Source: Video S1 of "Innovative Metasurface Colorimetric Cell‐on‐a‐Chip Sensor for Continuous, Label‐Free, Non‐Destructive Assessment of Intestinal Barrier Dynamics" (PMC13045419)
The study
The authors grow Caco-2 cells (human colon adenocarcinoma, used as a model of the intestinal lining) on a gold-coated nanocup-array chip in 96-well plates and image them over days, to follow the cell layer and its response to alcohol and to dihydroquercetin.

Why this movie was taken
It is cited where surface coatings (polyethyleneimine, poly-L-lysine, type IV collagen, none) are compared. It is a single panel; the file does not say which coating or seeding density is shown, and no drug or alcohol treatment is stated. It is transmitted-light colour imaging with no dye or fluorescent label. The chip's colour depends on the refractive index very close to its surface, so local colour can change where material lies against it. The printed clock runs from 2025-03-18 17:10:50 to 2025-03-21 09:11:09, about 64 h in 65 frames, so about one frame per hour. No scale bar is visible.

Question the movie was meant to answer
How do the cells, and the colour of the chip surface around them, behave over time on the chip?

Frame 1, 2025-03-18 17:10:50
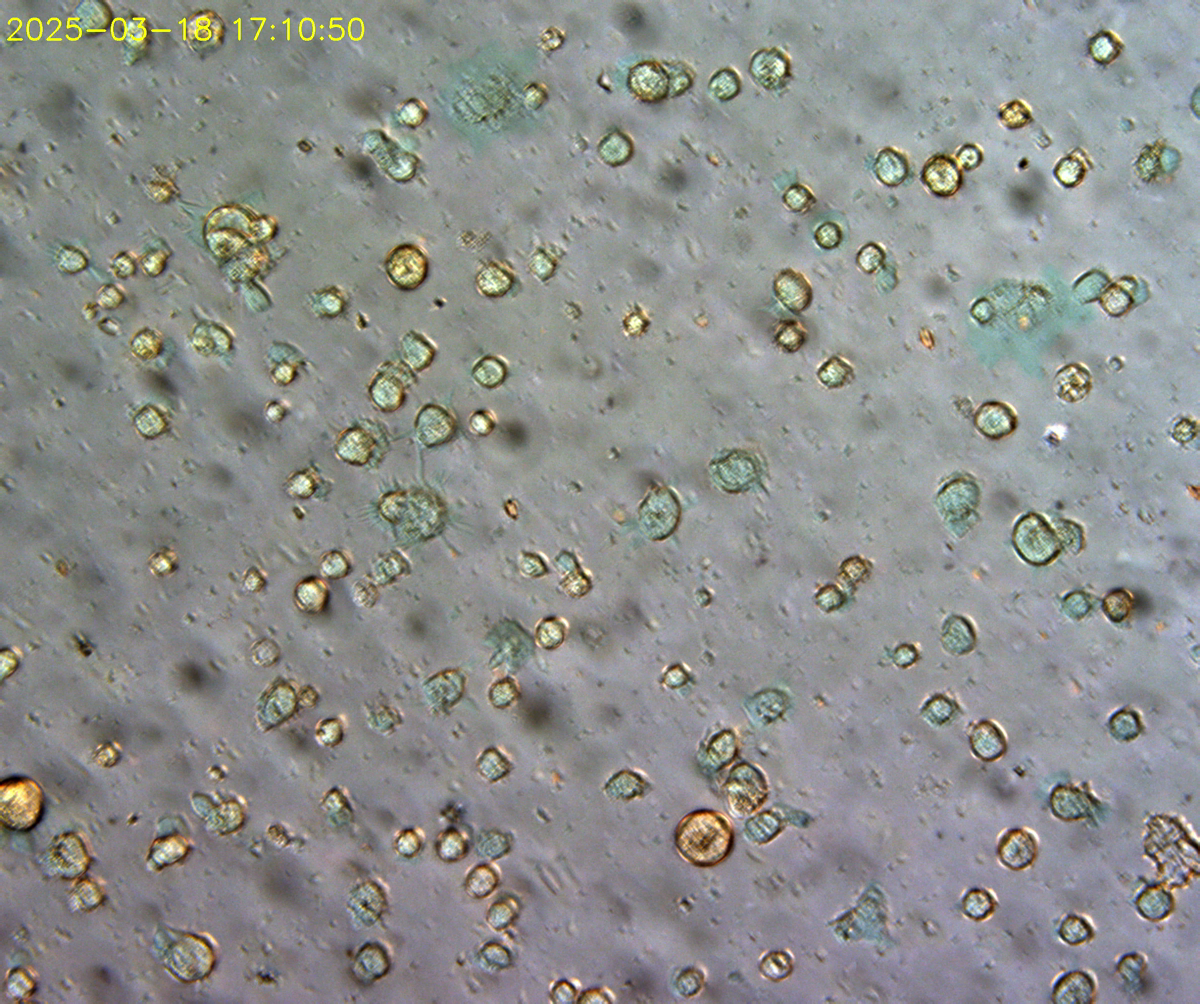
Caco-2 cells come from a colon tumour but can build an intestinal-type epithelium. Once settled, they normally grip a surface through integrins, push out actin-driven lamellipodia and flatten, then join through E-cadherin and tight junctions, divide into islands and eventually close a barrier sheet. Here they sit on a gold nanocup chip that senses refractive index only very near its surface, probably within a few hundred nanometres. Its colour should therefore report where basal membrane, or secreted matrix, lies close against the gold, while the transmitted-light outline shows the whole cell body. The movie tests how attachment and growth proceed over about 64 h without treatment being stated.

The population is now in early attachment, probably within hours of seeding, though the seeding time is not given. Most cells are still single or in twos and threes, rounded and strongly refractile, so cortical tension still dominates over spreading. A minority have moved ahead: their flattened bodies carry a colour-shifted margin, and two have broad, thin footprints reaching well past the cell body, as expected of lamellae pressed to the chip. Fine spikes radiate from several others, probably filopodia, though retraction fibres would look similar. Some round, granular bodies may be dead or dying. There is no continuous epithelium yet, and most of the chip is bare.

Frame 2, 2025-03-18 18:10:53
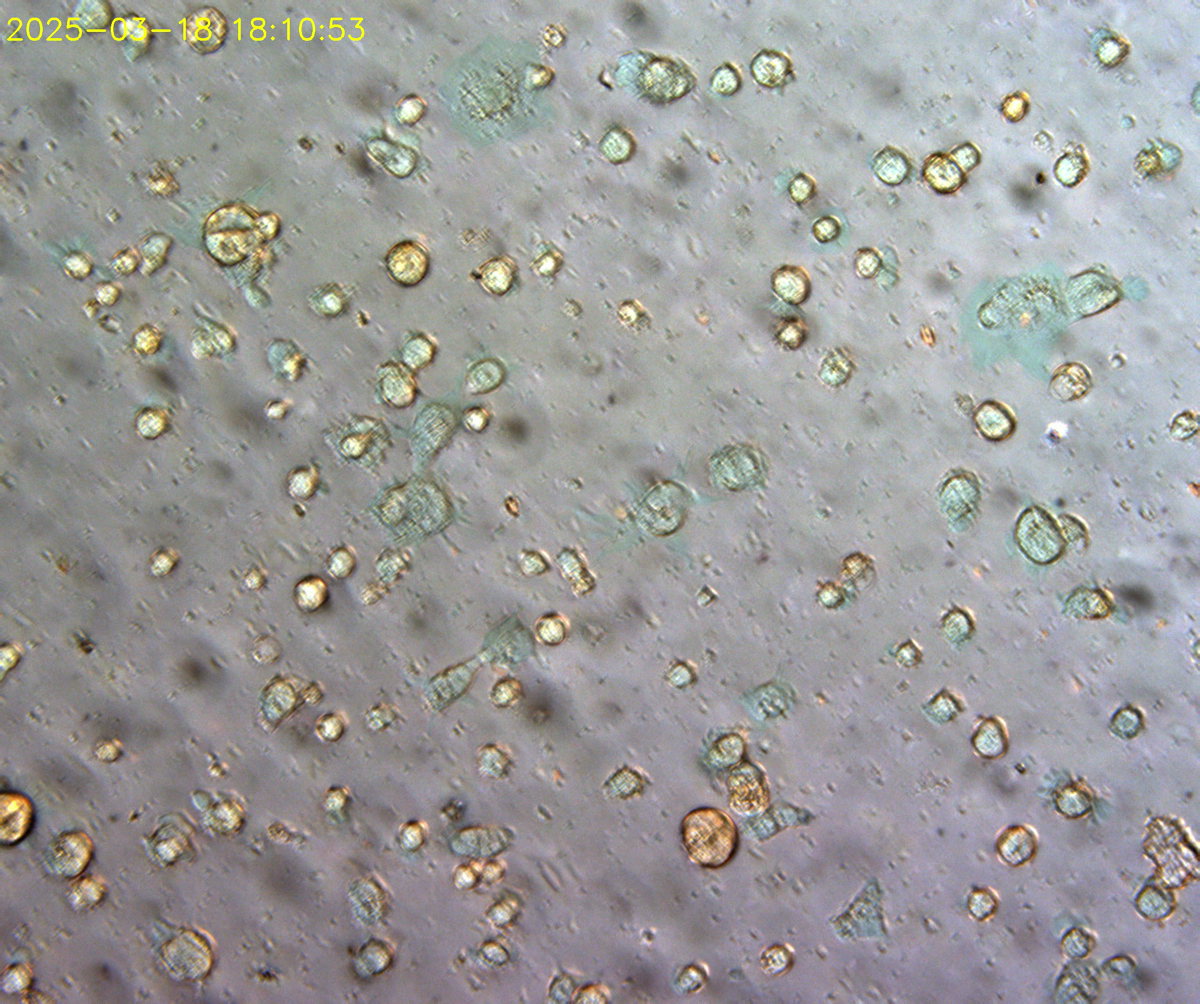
A minority of cells moves from anchoring to spreading within this hour, while most stay round, so attachment is far from synchronous. The clearest case is the neighbouring pair left of centre. The upper cell goes from a rounded body on a thin process to a flattened, elongated one reaching toward its partner, and the lower cell's radiating spikes largely give way to a broader body and margin. That sequence favours filopodia over retraction fibres here: probing spikes probably form integrin contacts, and Arp2/3-driven actin then fills in a lamella.

A cell near the centre gains a colour-shifted fan on one side, and the broad footprint near the top becomes fuller and rounder, both consistent with more basal membrane lying close to the gold. Lower down, another cell stretches toward a spread neighbour and now touches it by a narrow bridge. These contacts could seed E-cadherin junctions, but junctions cannot be seen here.

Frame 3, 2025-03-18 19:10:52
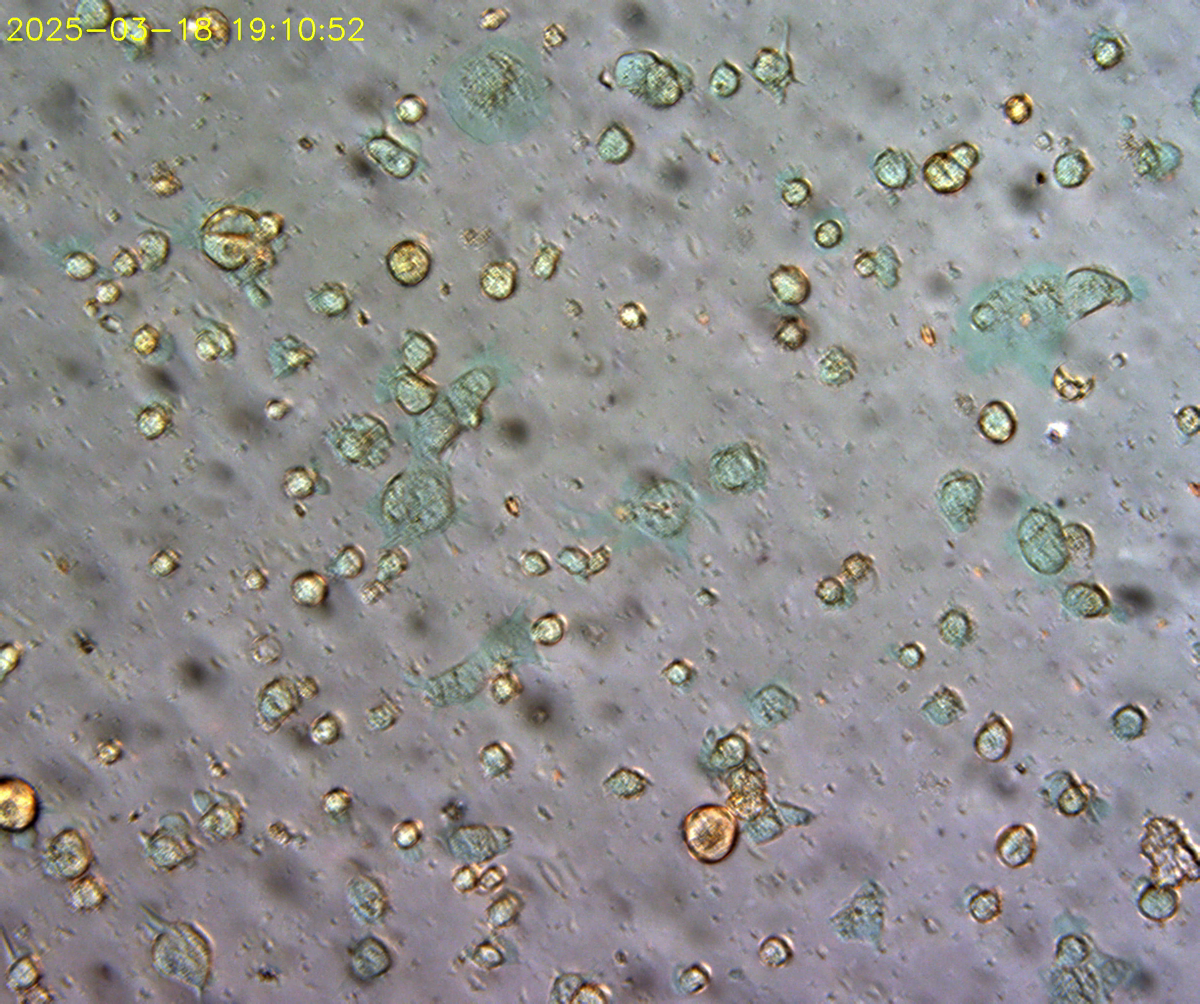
Spreading is now turning into grouping, though most cells still stay round. Beside the pair left of centre, a neighbour that was rounded an hour ago has elongated against the upper cell and put a colour-shifted fan out on its far side, making a small chain. A lamella advancing over bare chip while the other end stays against a neighbour is what contact inhibition of locomotion would give, though one frame pair cannot prove it. Lower down, the narrow bridge has widened into a continuous band, so that contact has held and grown, as expected if E-cadherin adhesion is stabilising it.

The footprint near the top has settled into a smoother, rounder disc, suggesting protrusion on all sides without polarity. Not every cell is gaining: next to the large footprint at upper right, a round cell's contents have drawn into a small, highly refractile crescent beside a clear swelling. A large bleb would do this, as would early apoptosis, perhaps after failed attachment (anoikis); the cause is not shown.

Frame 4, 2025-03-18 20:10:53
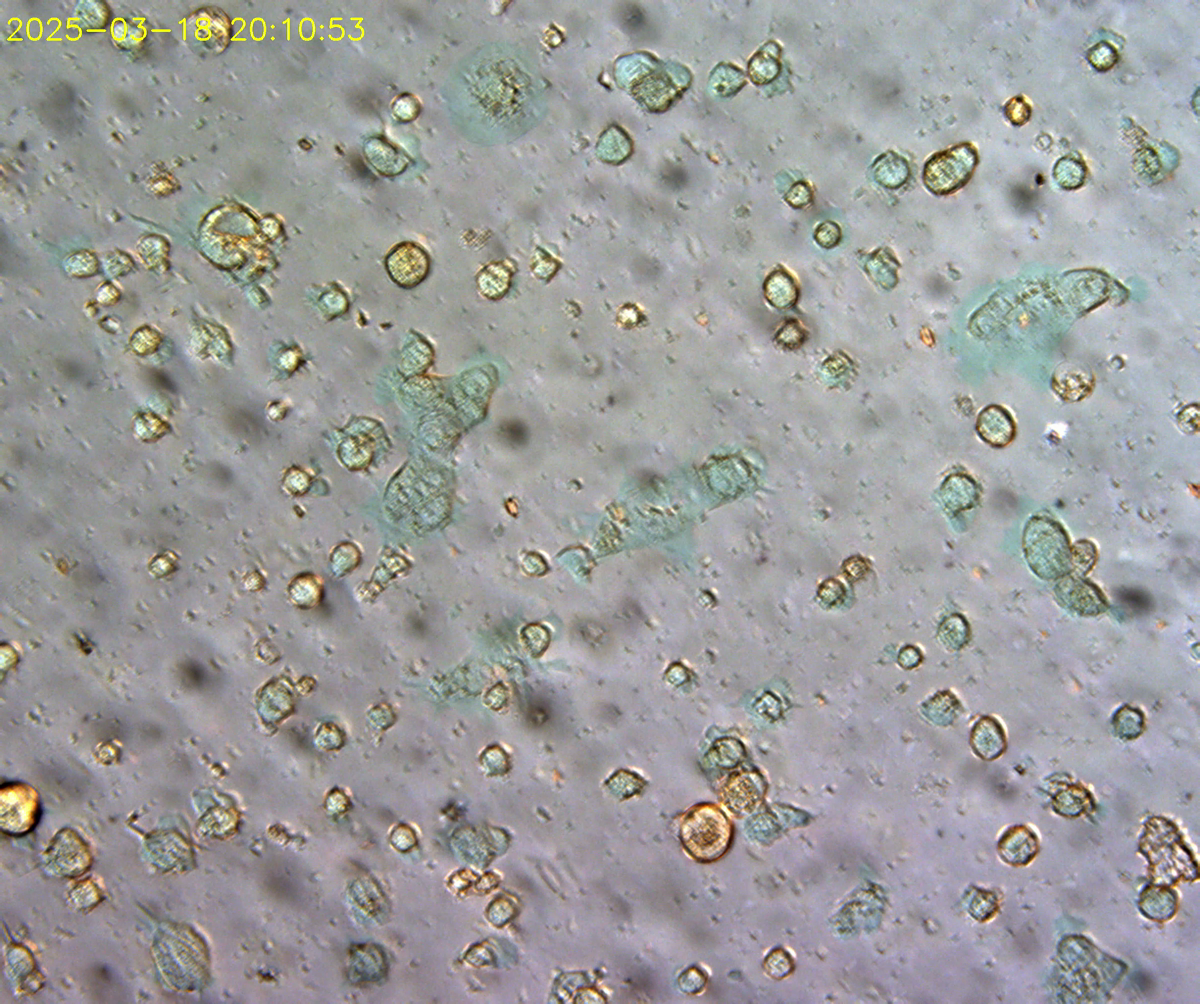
Cell-cell contact is now outpacing single-cell spreading. Near the centre, the fan-bearing cell was separate an hour ago. Its rounded neighbour has since flattened, and a continuous colour-shifted sheet joins the two, while two small cells on the far side have been drawn into line, the outermost putting out a fan of its own. Probably lamellae met and cadherin contacts held, with actomyosin pulling the bodies together. At lower right of the large footprint, a separate cell has also closed up against a spread pair. In the chain left of centre, a round cell has flattened into the group.

Gains are not all stable: the lower band's footprint has become patchier as two round cells settle over it, so my reading of a strengthening contact there is weakened. The lobed remnant beside the large footprint is now a rounder granular body; death remains likely, but its earlier shape may have been transient blebbing. Many single cells remain round.

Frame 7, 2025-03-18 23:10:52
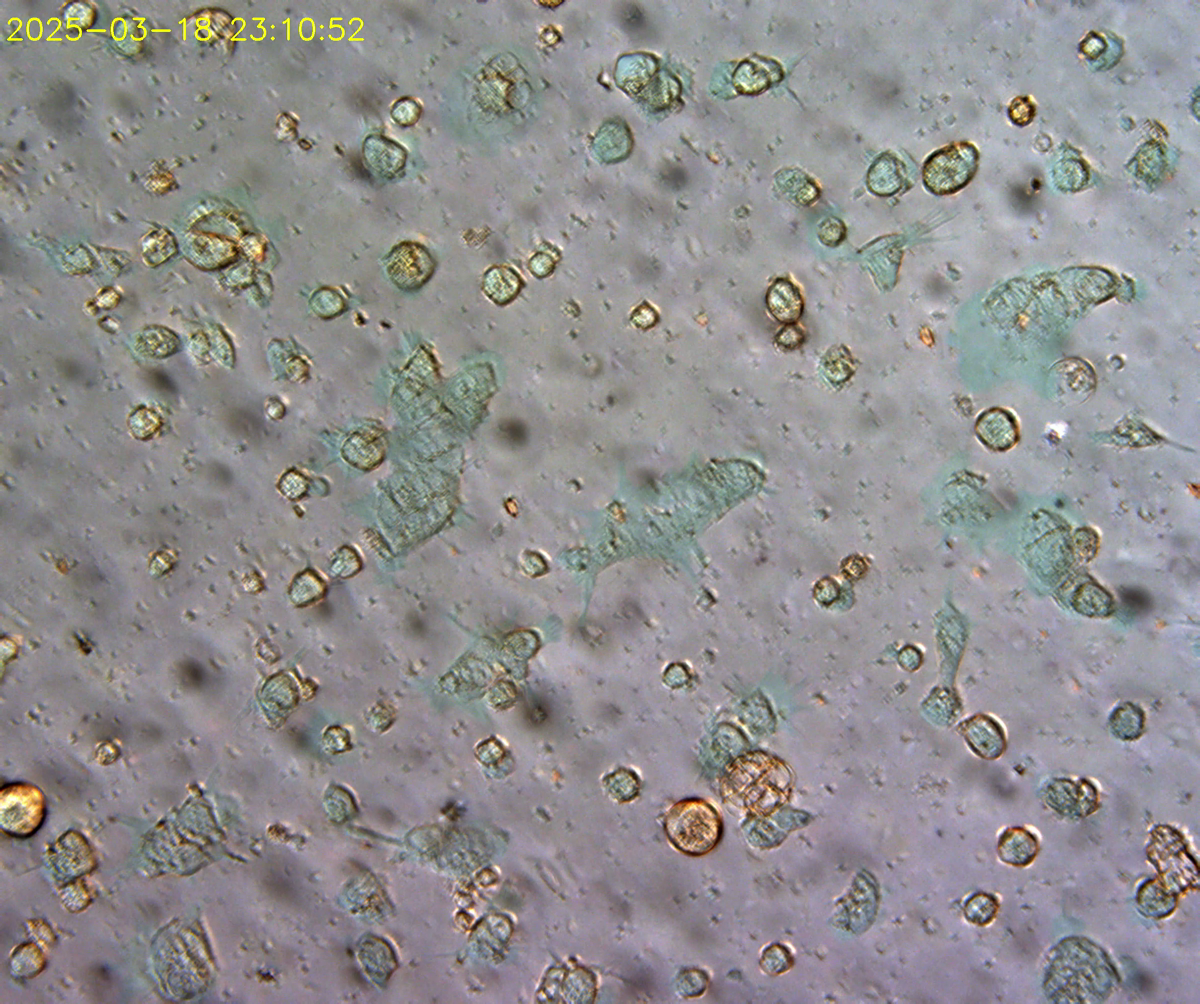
Small contacts are now growing into compact islands, and recruitment of neighbours, not visible division, is driving it. At lower left, two adjacent cells close up and flatten into one spiky-edged group. The chain left of centre and the central row lose the bright rims between their bodies, as expected when cells flatten and spread their tension across shared junctions. At right, a cell above the spread pair widens until their footprints meet, so more basal membrane probably lies near the gold between them. Others are still reaching out: one stretches a long process to a round cell, and near the top right a compact cell opens into a spike-fringed fan within the last hour.

The patchy lower band has re-formed as a compact trio, so its weakening was temporary. The disc near the top has lost its smooth outline, so that spreading was not stable. A granular body in the lower-centre cluster swells and fills with round compartments, probably a dying cell, while its neighbours keep spreading.

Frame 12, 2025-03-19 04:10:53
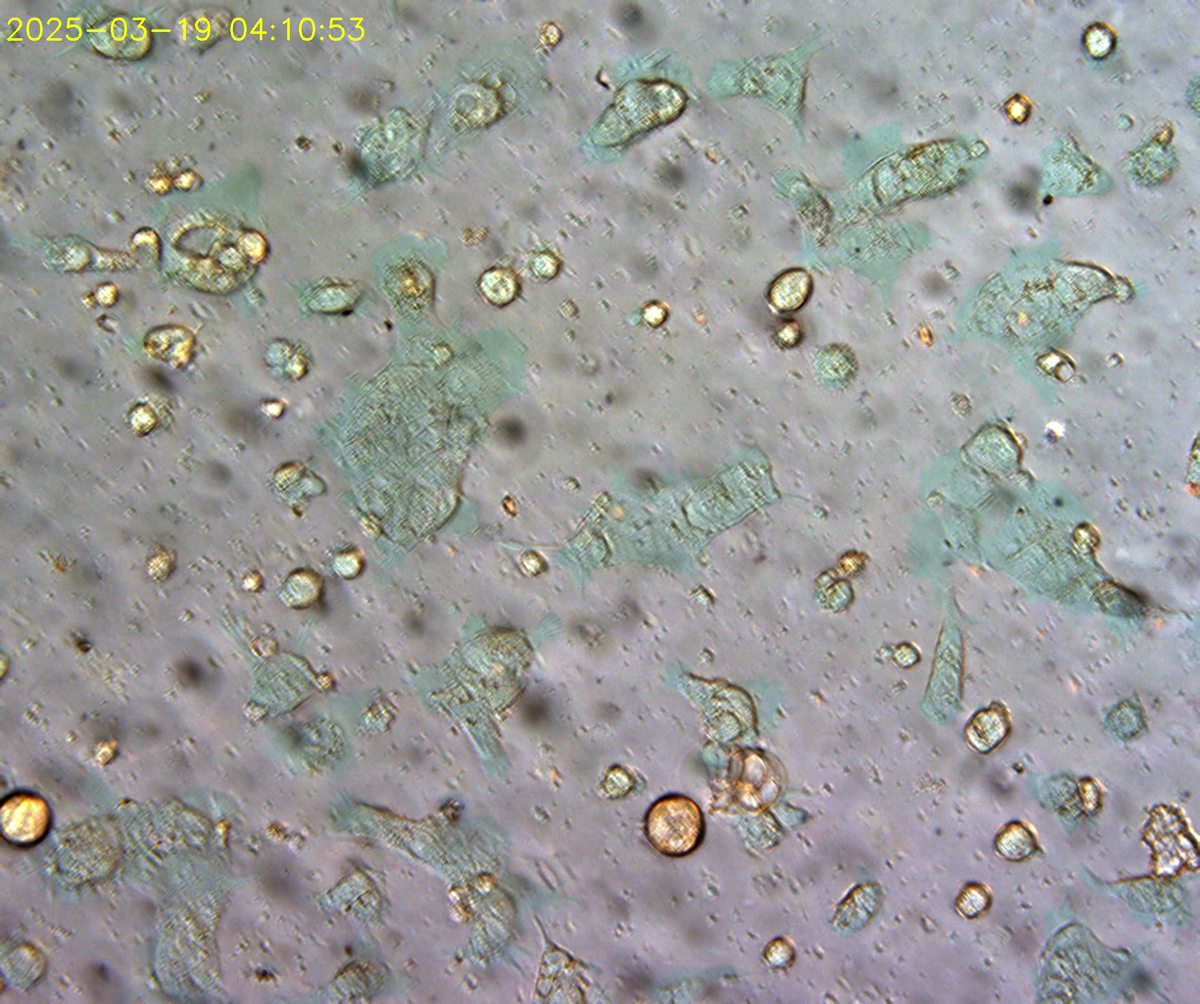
Islands are now fusing into small sheets, still mainly by spreading and recruitment. The left-of-centre island absorbs its round neighbour early, then pushes broad lamellae outward, and a cell beyond its upper edge flattens to meet it. At right, the two neighbouring footprints become one sheet within the first hour; a round cell above them stays round until the final hour, then flattens into its border. That delay then rapid spreading suggests contact helps trigger flattening, probably through cadherin and integrin signalling. The lower-left groups also join. As their internal rims fade, cells probably share tension across junctions, although barrier function cannot be judged.

Late attachers are still recovering: several lower-left cells open from compact bodies into flat, colour-shifted footprints. Close contact remains reversible, because the large upper-right footprint has contracted. The lower-centre body stays swollen, but its many small compartments have become fewer, larger and clearer. Vacuoles merging in a degenerating cell would explain that; it has not yet broken down. No division can be confirmed.

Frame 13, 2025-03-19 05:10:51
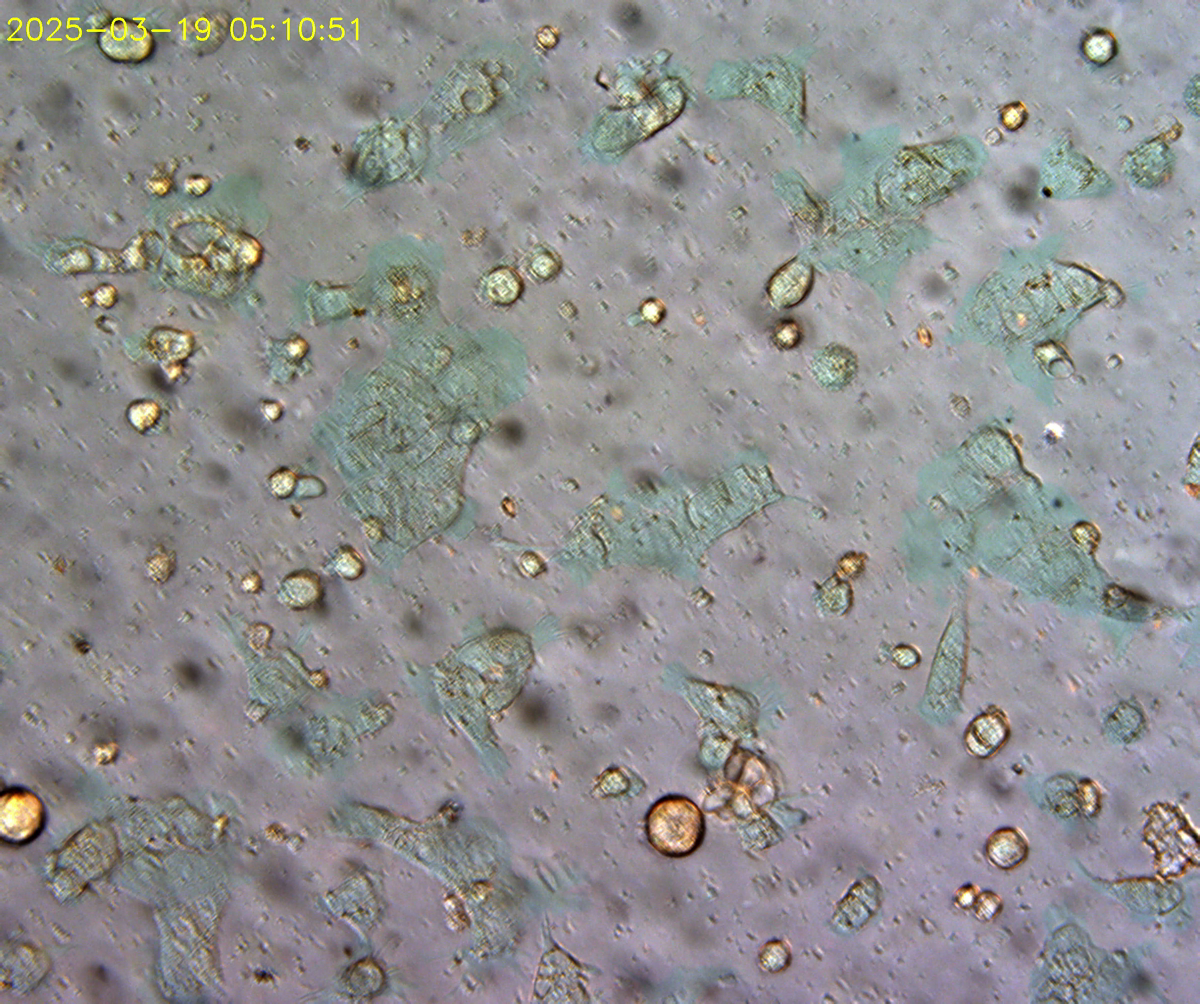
Recruitment continues to enlarge the islands, while some poorly attached cells lose ground. Above the left-of-centre island, a small oval cell flattens against the cell on the island's upper edge, and their footprints merge. At lower left, two neighbouring cells become linked by a colour-shifted bridge and close up on the flat cell above them. Near the upper-right group, a round cell draws into a teardrop whose tip meets the group's edge. It is probably beginning cadherin-mediated adhesion, although its body remains rounded.

Other cells contract: left of the main island, a ragged cell becomes a bright sphere with a smooth lobe, and near the top a spread cell's upper part breaks into lobes. Both suggest actomyosin-driven blebbing, perhaps early death, but blebs can reverse. At lower right, one small refractile body has become two; its size makes fragmentation at least as likely as division. Net growth therefore still depends on contact and spreading.

